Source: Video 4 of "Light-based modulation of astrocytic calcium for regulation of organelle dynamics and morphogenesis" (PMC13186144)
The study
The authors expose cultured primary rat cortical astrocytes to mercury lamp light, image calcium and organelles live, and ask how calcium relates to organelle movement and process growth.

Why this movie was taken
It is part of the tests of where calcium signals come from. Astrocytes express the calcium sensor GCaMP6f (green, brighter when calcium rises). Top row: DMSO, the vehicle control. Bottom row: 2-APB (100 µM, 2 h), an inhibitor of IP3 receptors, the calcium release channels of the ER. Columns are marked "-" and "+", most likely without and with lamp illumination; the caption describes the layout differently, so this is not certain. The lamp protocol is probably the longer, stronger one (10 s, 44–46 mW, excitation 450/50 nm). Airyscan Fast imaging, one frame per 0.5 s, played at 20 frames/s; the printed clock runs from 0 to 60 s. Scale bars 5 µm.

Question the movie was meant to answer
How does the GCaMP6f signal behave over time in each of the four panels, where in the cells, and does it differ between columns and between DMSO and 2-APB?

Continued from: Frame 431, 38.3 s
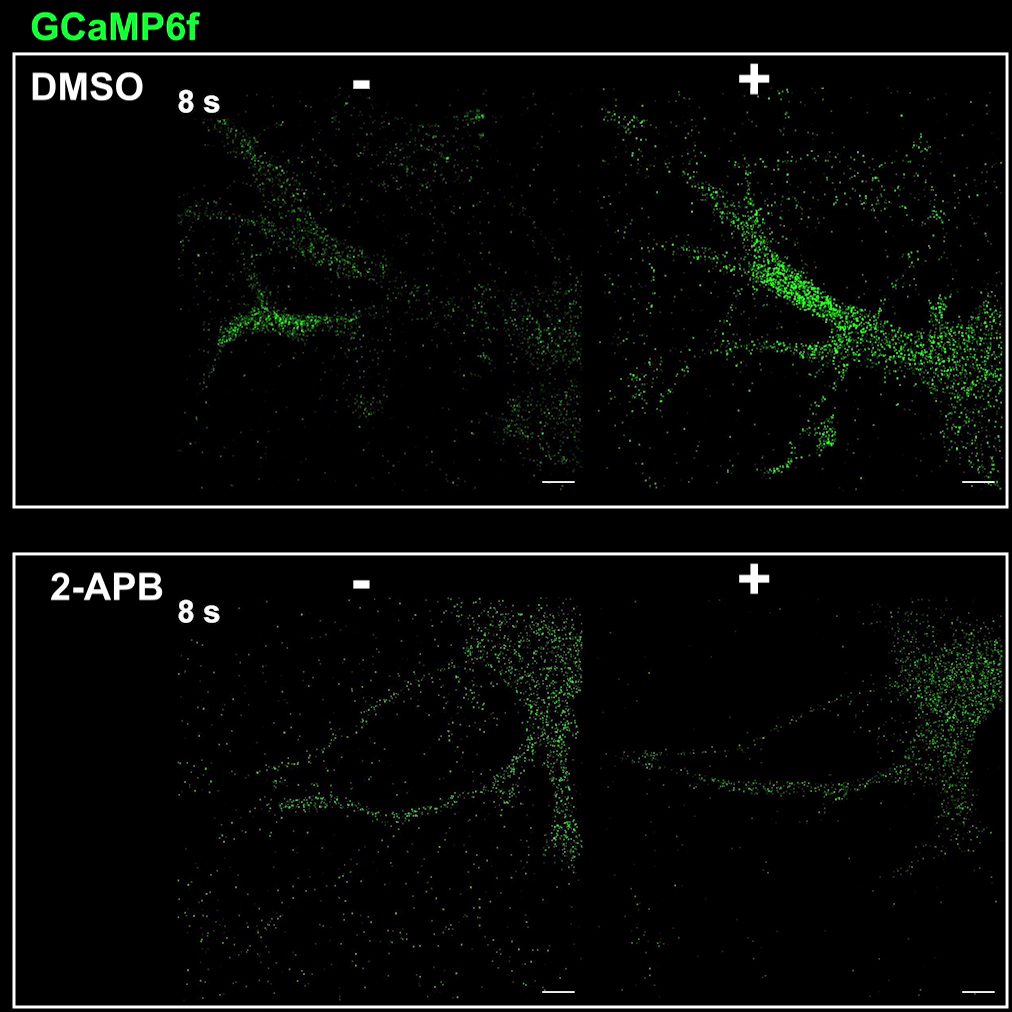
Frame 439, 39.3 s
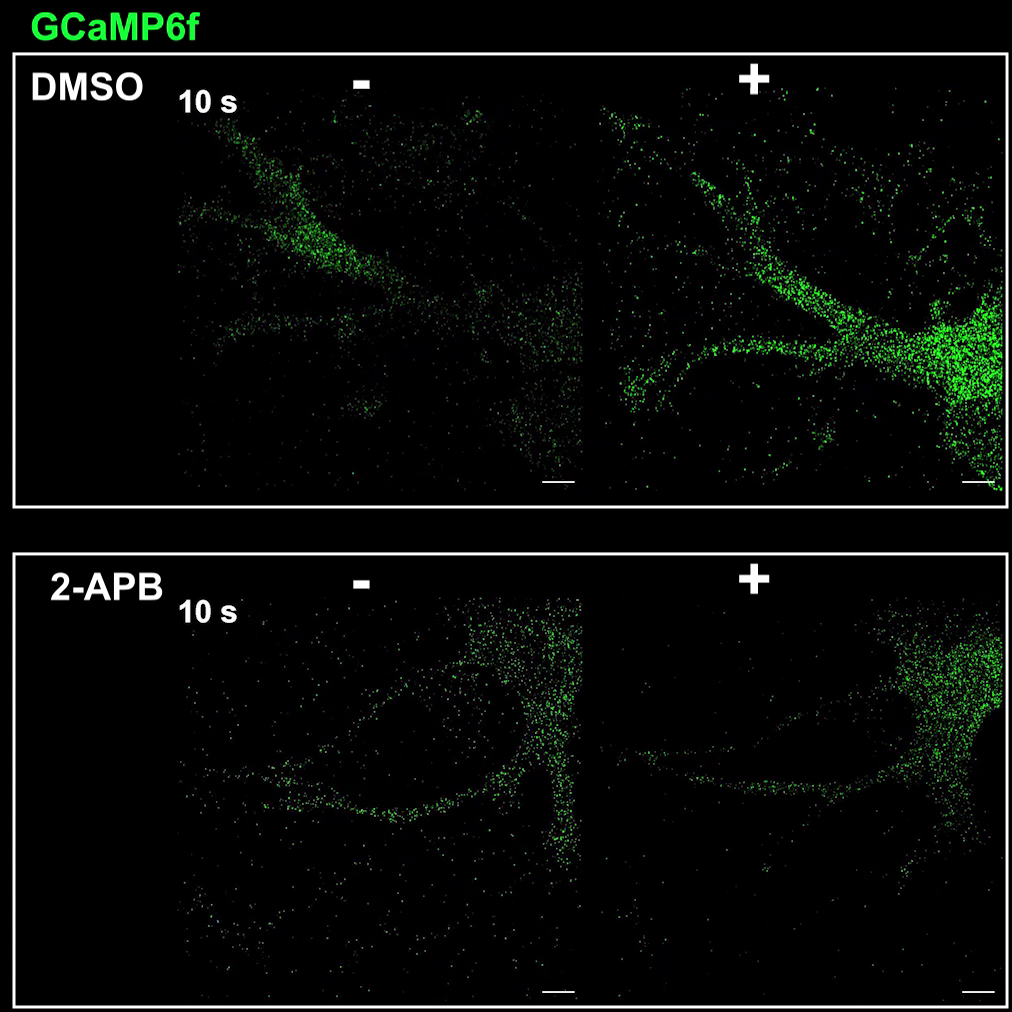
The wave in the DMSO "+" astrocyte now invades the soma, turning a process event into a nearly cell-wide one. GCaMP6f climbs sharply in the soma between 9 and 10 s, strongest where the process trunk joins it and weaker and slightly later in the rounded lower part, which is probably the nucleus. A small protrusion at the soma edge flares just before, at about 8.5 to 9 s. The side branch also fires: its outer half is bright by about 9 s, before the stretch nearest the trunk is strong, and its tip follows by 10 s. It was therefore probably recruited at its own release site as the wave passed, not simply filled from the trunk. Strong somatic signal despite the larger volume argues for fresh release there, probably from ER stores recruited through IP3 receptors, rather than spillover. The staggered timing shows a propagating response, not simultaneous calcium release.

In DMSO "−", the side branch falls quiet as the upper process begins to refire by 10 s, without its soma. The 2-APB "+" soma is only modestly brighter, possibly an early rise; 2-APB "−" is essentially unchanged.

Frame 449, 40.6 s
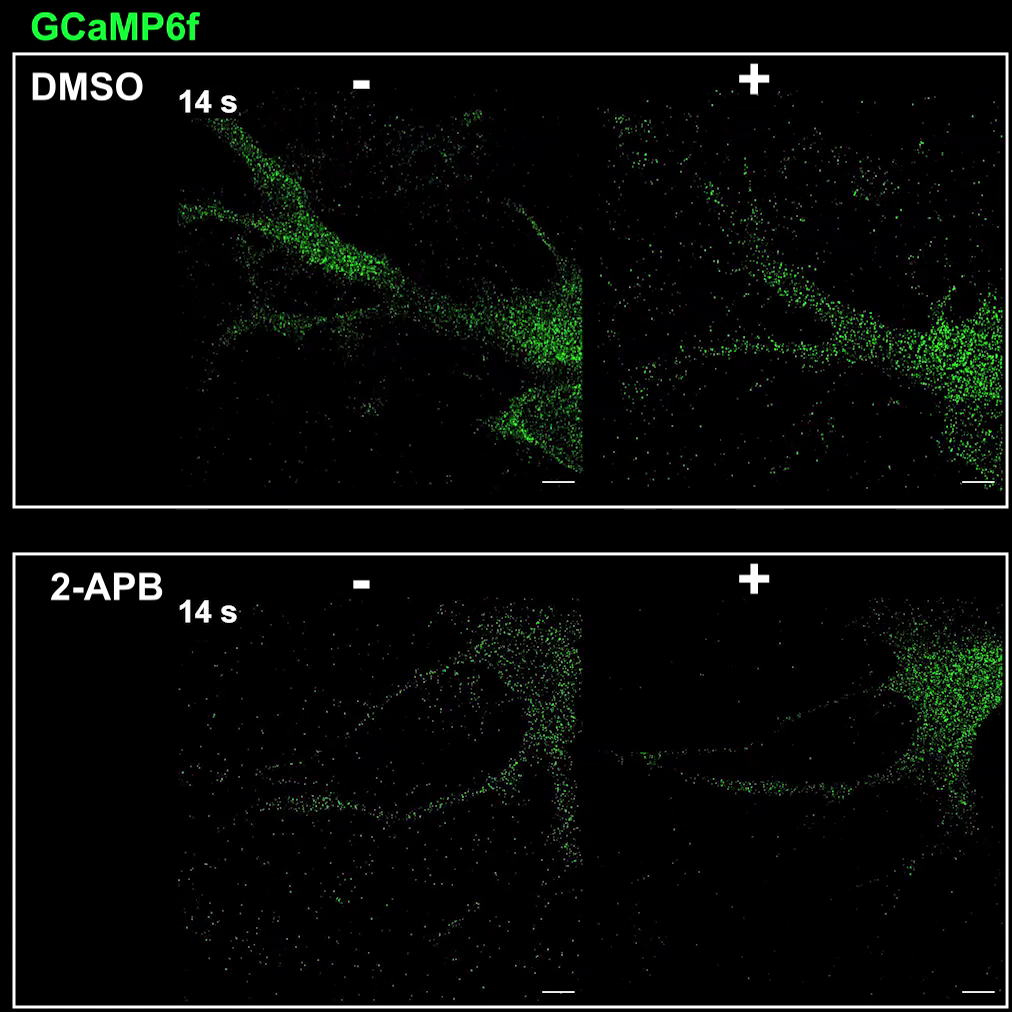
The DMSO "−" astrocyte now also brings its soma into the response. GCaMP6f builds in the upper processes from 10 to 13 s and flares in the side branch at 13 s, while the soma stays dim. By 14 s the soma, its thin protrusion and the neighbouring lower lobe are all bright; the lobe's dim, round interior inside a bright rim looks like a nucleus in thin cytoplasm, probably of the same cell. The trunk brightens mainly near the soma, so calcium may have risen there separately or arrived from cytoplasm outside the field, not only from the processes. This abrupt rise, three- to fourfold within 0.7 s, suggests regenerative ER release.

The DMSO "+" astrocyte recovers as pumps presumably outpace release: its branches dim over 11–14 s, and the soma starts falling last.

The 2-APB "+" soma has brightened gradually since 10 s without a process wave; 2-APB "−" stays quiet. On the before/after reading, the DMSO cell makes large somatic rises both before and after vehicle, as a sound control should, while the drug-treated cell shows only a slow swell. The other cell has not yet surged before drug either, so the comparison within that row is still open.

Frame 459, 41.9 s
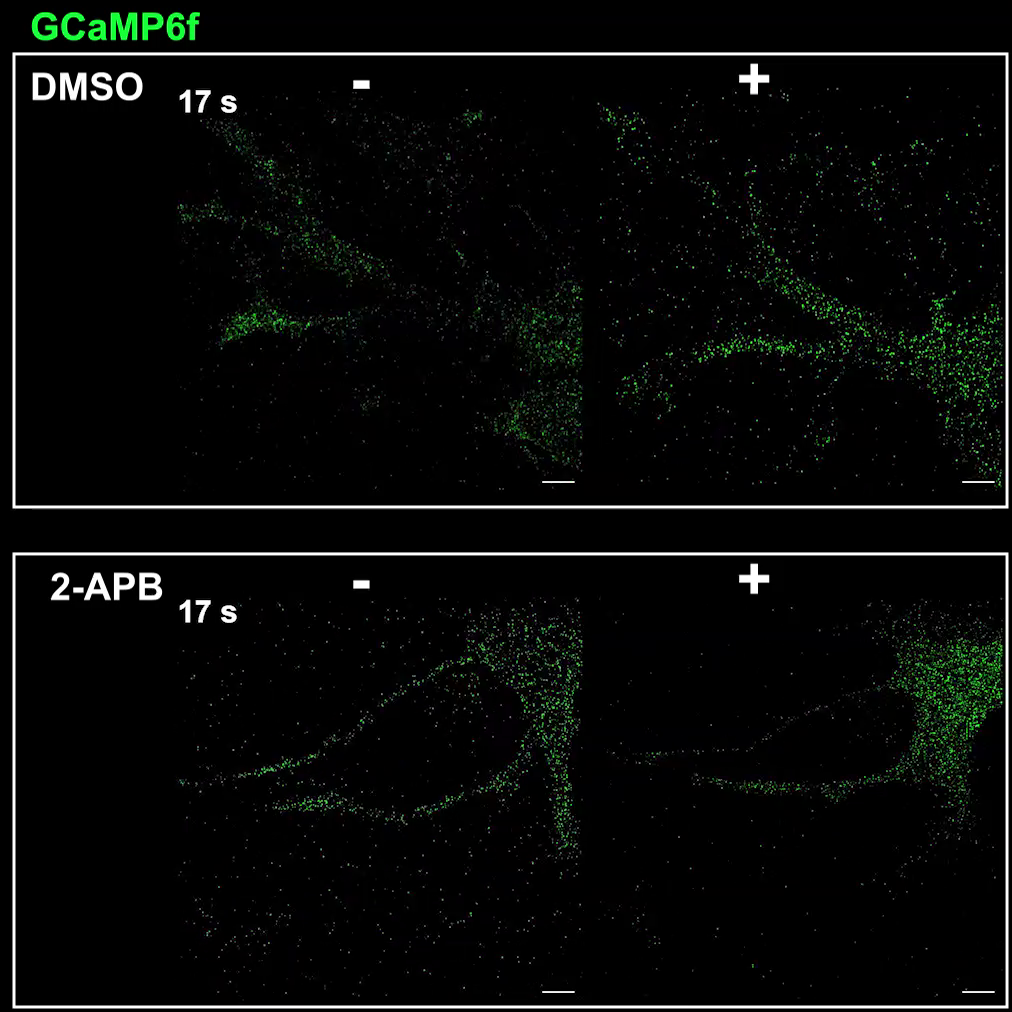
The DMSO "−" astrocyte clears its somatic calcium quickly. The processes dim first, while the soma and the lower lobe stay bright until about 15 s and then fall sharply by 16 s and further by 17 s. Release has therefore probably shut off, through receptor inactivation or store depletion, leaving SERCA and plasma membrane pumps to win. The side branch nevertheless refires at its distal end at 17 s. After its flares at about 2, 5, 8 and 13 s, this points to a local source that recovers within a few seconds, independently of the soma.

In DMSO "+", the soma keeps declining while the side branch refires at 16–17 s and the upper process brightens slightly, neither yet renewing the somatic rise.

In 2-APB "−", the upper thin process lights up distally at 16 s and its signal extends partway toward the soma by 17 s without reaching it, so local release is active there. The 2-APB "+" soma reaches a rounded peak near 14–15 s, somewhat under twice its starting level, and has begun to fall slowly. A rise over several seconds with no process event could reflect weak residual release, calcium entry or slowed clearance.

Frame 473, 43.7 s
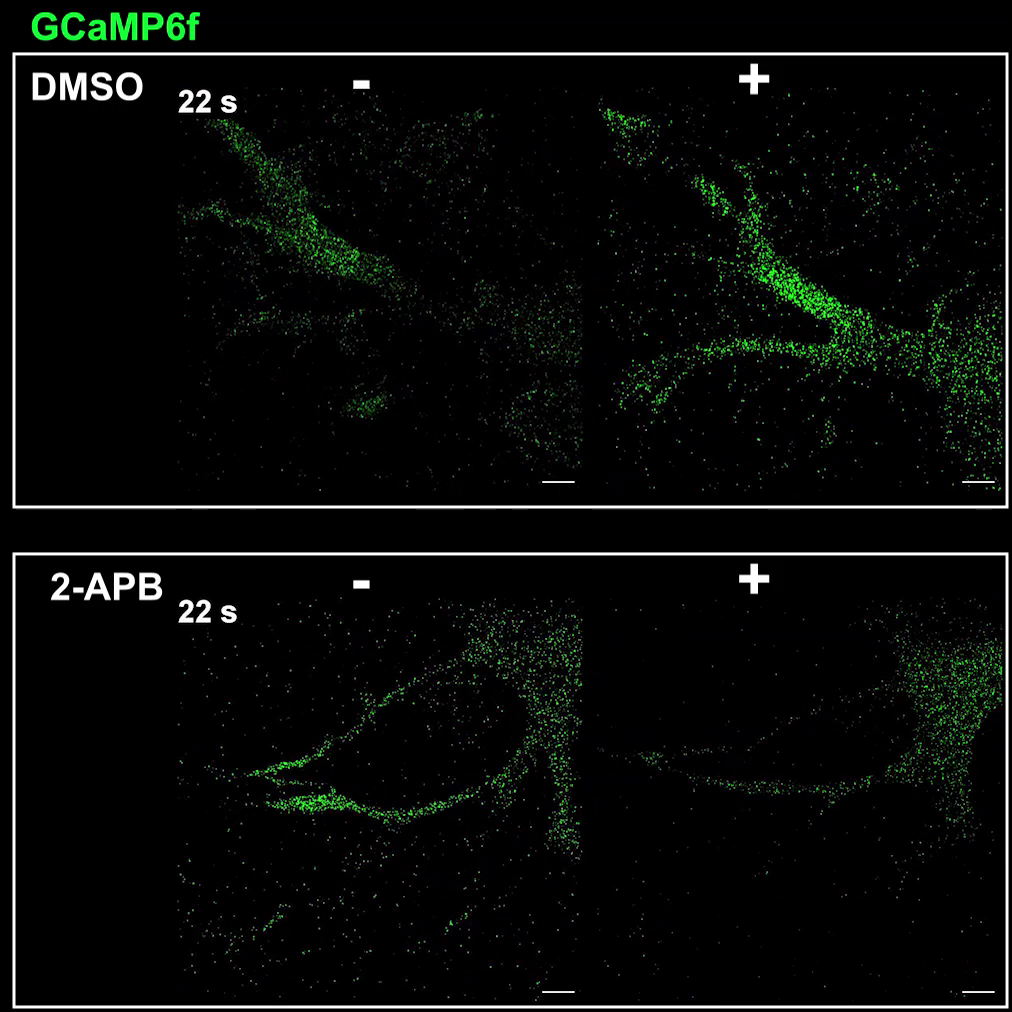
The DMSO "+" astrocyte fires its processes again, about 16 s after the branching region lit the first time, but by a different route. GCaMP6f first rebuilds in the inner part of the upper process and the side branch at 21 s; by 22 s the signal fills some 50 µm of process, including distal branches and far tip, within one sampled step. There is no slow front moving in from the tip, so many sites were probably close to threshold together, perhaps because IP3 is raised throughout. The soma has not followed. The recovery shows that stores have refilled and IP3 receptors can open again.

In DMSO "−", the soma returns to near rest. Small protrusions at its edge flare at 18 s, then the upper processes refire from 20 s, roughly 10 s after their last rise, stopping short of the soma. Process calcium evidently does not always recruit the soma; in living hippocampus too, some events begin in distal processes and fade before the cell body (PMC11089000).

In 2-APB "−", the swollen end of the lower process fires at 19 s and its signal runs about 35 µm toward the soma by 20 s, stopping short of it; the upper process refires distally at 22 s. The 2-APB "+" soma slowly dims, so its rise was transient.

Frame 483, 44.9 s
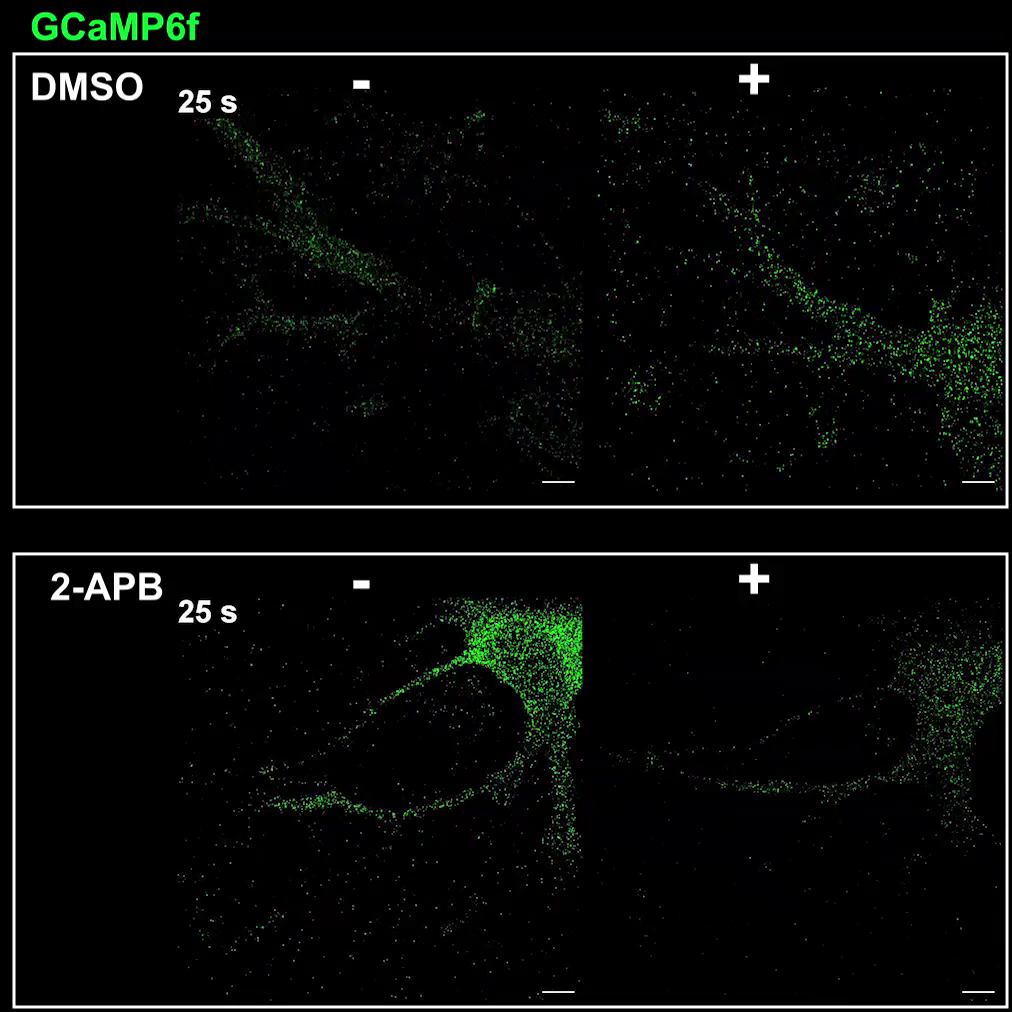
The 2-APB "−" astrocyte now fires a strong somatic calcium rise. The signal in its upper process extends to mid-process between 22 and 23 s and fades without clearly reaching the soma, while the lower process stays raised. At 24 s the soma is only slightly brighter, mainly near the upper process's junction, but by 25 s it is intensely bright, about fourfold, and the proximal process has brightened again. The process events may have triggered the soma, but the surge far exceeds the faint signal that preceded it, so passive spill is unlikely. Fresh release through IP3 receptors fits best, perhaps helped by ryanodine receptors. If "−" means before treatment, this is the lamp response of the cell without drug, the reference against which its "+" panel must be read, and not resistance to 2-APB.

In DMSO "+", the second process event collapses by 24–25 s and the soma rises only modestly, suggesting incomplete recovery of somatic release. In DMSO "−", the side branch and a soma-edge protrusion flare around 24 s without recruiting the soma. The 2-APB "+" soma keeps dimming.

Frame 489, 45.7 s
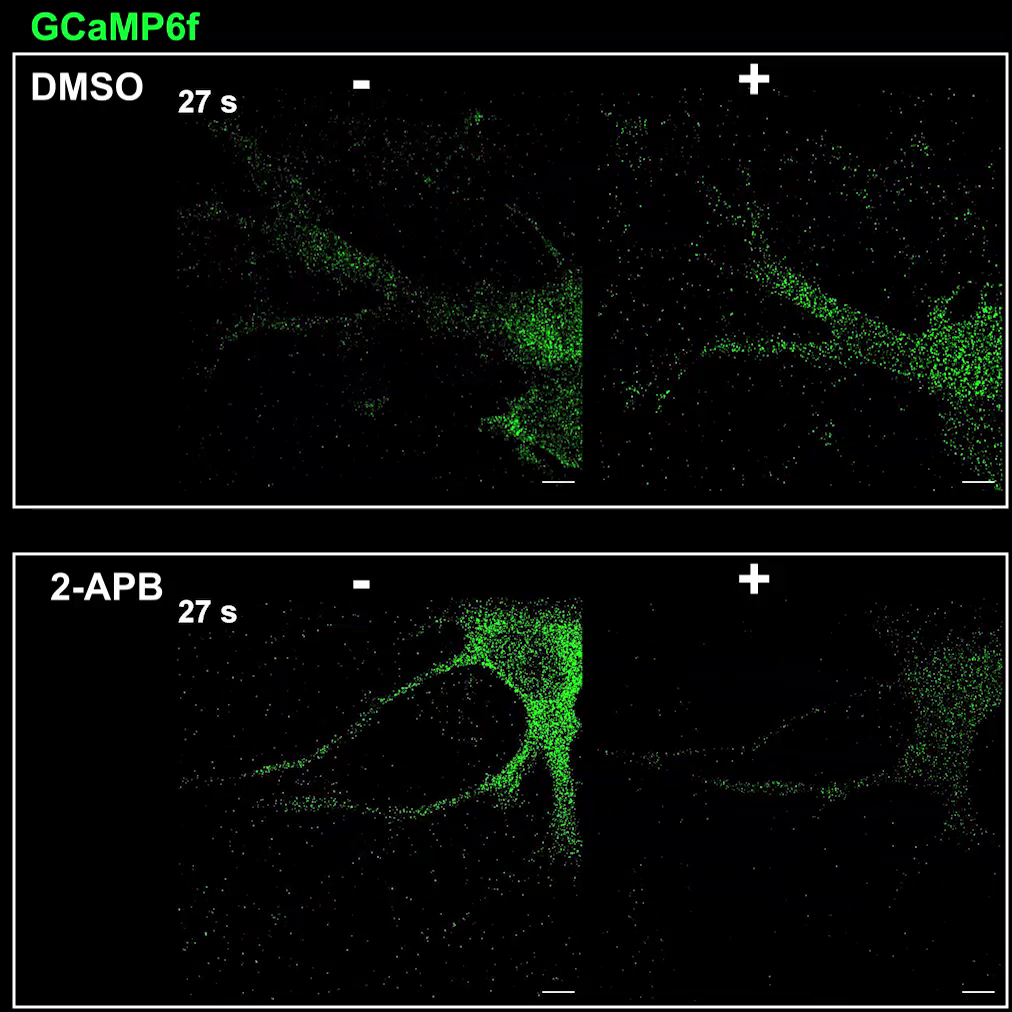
The 2-APB "−" astrocyte turns its somatic rise into an outward calcium wave. GCaMP6f surges by 26 s in the lower soma and the process below it, while the upper soma dims slightly. By 27 s the signal has moved about 20 µm out along the upper process, roughly 10 µm/s, close to the first DMSO "+" wave. Strong signal far from the soma suggests regenerative release rather than dilution by diffusion, so in this panel, probably the cell before drug, stores and receptors work much as in the DMSO cell. The lower process brightens only near the soma, while its swollen end, active earlier, fades and may still be recovering.

The DMSO "−" soma and lower lobe fire again between 26 and 27 s, about 12 s after their last rise. They rise together as the distal processes dim and the trunk brightens little beforehand, strengthening the idea of a somatic or out-of-field source.

In DMSO "+", the side branch refires at 26 s and the lower part of the upper process follows, with the soma already climbing to about twice its resting level by 27 s. 2-APB "+" stays low.

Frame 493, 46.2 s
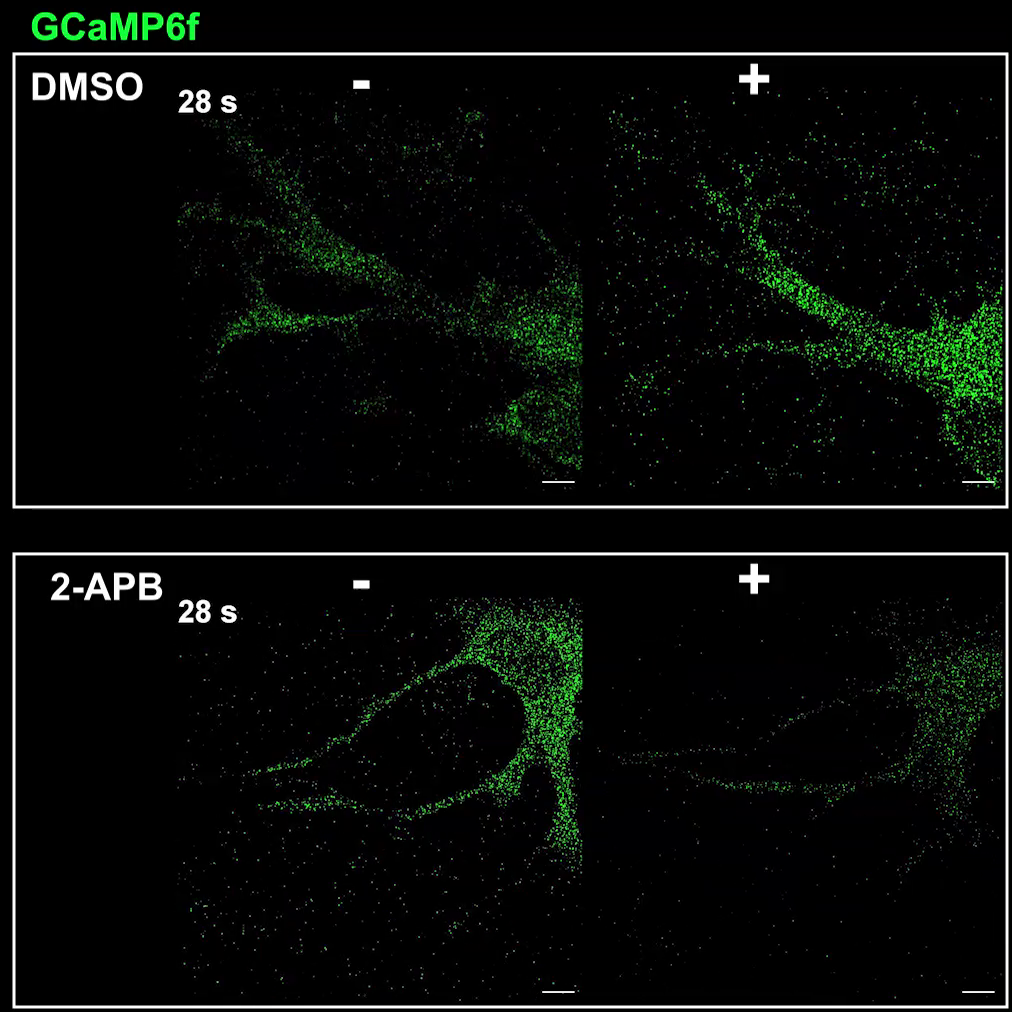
The DMSO "+" astrocyte recruits its soma a second time, about 18 s after the first somatic rise. The side branch that fired at 26 s dims, while GCaMP6f rises in the upper process, trunk and soma together by 28 s, again strongest where the trunk meets the soma and weaker in the lower part. The signal builds as it reaches this larger volume, so spillover from the processes is unlikely to suffice; somatic stores have probably refilled enough for IP3 receptors to release again. The weak response at 24–25 s may have been an early, subthreshold stage rather than a lasting failure to recover.

The DMSO "−" soma and lower lobe already dim, showing fast shut-off and clearance, but their calcium rise is spreading outward: the trunk lights from its somatic end and the base of the upper process follows by 28 s. The side branch, which joins this stretch, flares at the same time, about 4 s after its last flare, so the somatic wave may have set it off.

In 2-APB "−", the soma and processes begin to fade but remain well raised 3 s after the surge. 2-APB "+" stays low.

